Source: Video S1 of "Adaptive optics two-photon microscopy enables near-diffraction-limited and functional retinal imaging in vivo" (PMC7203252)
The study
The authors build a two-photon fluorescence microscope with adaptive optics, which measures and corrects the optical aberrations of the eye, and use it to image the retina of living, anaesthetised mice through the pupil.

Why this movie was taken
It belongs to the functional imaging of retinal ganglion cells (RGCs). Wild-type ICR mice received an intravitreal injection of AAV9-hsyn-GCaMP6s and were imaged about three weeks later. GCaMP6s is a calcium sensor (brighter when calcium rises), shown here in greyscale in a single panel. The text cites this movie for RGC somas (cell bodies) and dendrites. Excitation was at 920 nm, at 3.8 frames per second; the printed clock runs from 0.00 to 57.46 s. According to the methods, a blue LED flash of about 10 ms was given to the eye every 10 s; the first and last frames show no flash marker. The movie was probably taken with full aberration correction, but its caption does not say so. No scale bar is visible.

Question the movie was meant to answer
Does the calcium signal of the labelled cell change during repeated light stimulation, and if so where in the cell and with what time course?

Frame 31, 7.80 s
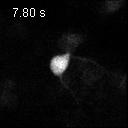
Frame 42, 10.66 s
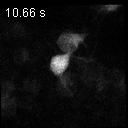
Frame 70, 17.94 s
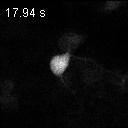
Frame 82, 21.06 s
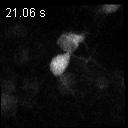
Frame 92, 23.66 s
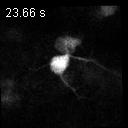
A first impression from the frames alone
Labelled cell responds about two seconds after its neighbours in all six cycles, with a fixed delay. Seen: neighbours rise within about 0.3-0.5 s of each cycle start, while the labelled soma reaches half its rise about 2 s later (2.34, 12.48, 22.62, 32.76, 42.90, 53.04 s). The spacing is constant to within one frame, and it is brightest about 3-4 s after the presumed flash. Established: GCaMP6s kinetics and ordinary ganglion-cell latencies are too short for this lag. Inference: besides the release from inhibition or OFF-type rebound proposed in the notes, an intrinsic melanopsin response deserves testing. The stimulus is blue, intrinsically photosensitive ganglion cells are known for slow, long-lasting responses, and this cell shows only a few long processes. A delayed network event is also possible. The cause is unknown.

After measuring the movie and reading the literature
Some retinal output cells answer flashes late
In the living mouse eye, one brightly labelled retinal cell and its dendrites begin to brighten more than a second after each blue flash, long after eight neighbouring spots, and two cells of 23 spots in a second movie do much the same.

What comes first is what cannot be shown: no flash record, no long light step, no intensity series and no drug test is available, so the cause of the delay is untested.

What is seen is firm. In Video S1 the brightest ganglion cell rises late in 6 of 6 cycles. Its half-rise is 2.12 s after cycle start (SD 0.06), against 0.24-0.51 s for most neighbours. It stays nearly flat until about 1.4 s. Dendrites rise with the soma to within one frame. In an automatic census of 15 spots, 8 are early, 4 late and 3 mixed, and the 4 late spots lie on or along this one cell. A map of the late step draws its arbor while most neighbours are fading.

One correction matters. The movies carry filler frames at cycle boundaries, which my first check missed. Time zero is therefore uncertain by about a frame, and onset is roughly 1.1-1.4 s after the flash. The lag behind neighbours in the same frames is not affected. The first reader's 'two seconds' is the half-rise.

The effect repeats in 1 of 2 other calcium movies. S2 has 2 late spots of 23, each in 9 of 9 cycles, plus 3 that dim first. S3 has none among six cells. The total is three late cells in two fields.

The authors plot the delay without discussing it: in Fig. 2c the dendrites of this cell rise well after each flash line. Their text gives decay times and mentions ON and OFF types. Fig. S9, with the soma trace, could not be opened.

The leading explanation, an inference at about 45%, is an OFF-type or released response as photoreceptors recover from a strong flash; rod saturation lasting about a second or more is plausible. Two results speak against it. The labelled cell shows no dip before rising. And in S2, two of three suppressed cells recover later (1.69 s) than late cells switch on (1.17-1.24 s), so one shared release is not supported. Inhibition delaying an ON input is nearly as likely, although the delays found in print are shorter. Melanopsin, which the first reader wished to test, is less likely: published intrinsic responses peak near 6 s and decay over about 20 s at room temperature. It is not excluded.

The observation is real and reproducible within its counts, is already visible in a published panel, and most likely reflects ordinary retinal circuitry under a strong flash. A flash-intensity series would help: a recovery response should come later with brighter flashes, a melanopsin response earlier.

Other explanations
Polysynaptic inhibition delaying an ON input: about 30%. For: small early bump, then late rise; no initial dip. Against: delays found in print are hundreds of ms (abstract; PMC4949255). Untested.
Intrinsic melanopsin response: about 10%. For: blue flash, peak at 3-4 s. Against: M1 dim-flash responses peak near 6 s with ~20 s decay and no sigmoidal onset in wild type at room temperature (PMC8648817); here a dead time above 1 s and a return each 10 s. Warmer tissue, brighter flashes (shorter time to peak) and other subtypes keep it open.
Sensor or health artefact in a very bright cell: about 6%. Slow GCaMP6s blurs an onset but does not add dead time; two ordinary-brightness S2 cells do the same.
Second flash or display timing: about 3%. Fig. 2c draws one flash per 10 s; filler frames shift all cells equally.
Motion, focus, neuropil: about 3%. The early bump may be neuropil; the late rise is not.
Eye movement, pupil or blood-flow event: about 3%; early cells do not share it.

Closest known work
PMC7203252 (source, opened): same cell, delayed dendritic rise plotted in Fig. 2c, not discussed. This is the nearest result. What is left: the soma and arbor lag measured against neighbours, and two similar cells in S2.
PMC4949255 (opened): mouse ganglion cells with a second peak tens to hundreds of ms after the first; earlier, and not late-only.
PMC3931627 (abstract only): inhibition delays ON spiking of rabbit local edge detectors by about 340 ms; shorter.
PMC8648817 (opened): melanopsin flash kinetics; slower and longer.
PMC7014685 (opened), PMC9880052 (opened): rod saturation times; no ganglion cells.
PMC10089658 (opened): in vivo AO two-photon calcium imaging in rd1; no flash latency in the passages read.
PMC12628489 (opened): review, no latency found.
PMC6059848 (Bar-Noam 2016, earlier in vivo two-photon work): not available, unchecked.

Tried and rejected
Shared release of late and suppressed cells: mostly not supported (1 of 3 suppressed cells overlaps in time).
Pre-rise dip in the labelled cell: not found, though the same traces show dips in three S2 cells.
Dendrites faster than soma: mean half-rise lead 0.03-0.06 s, sign varying by cycle, below one 0.26 s frame; the paper's 'faster' onset is not resolved here.
Melanopsin kinetics: compared with one opened paper at room temperature only; weakened, not excluded.
Second dim late cell in S1: withdrawn as a separate count.
Clipping, drift, bleed-through as the source of the late rise: rejected.
A first call of the census failed on an array-length error and was rerun. The census thresholds were mine; 3 of 15 and 3 of 23 spots are mixed and could be overlap of early and late signals.

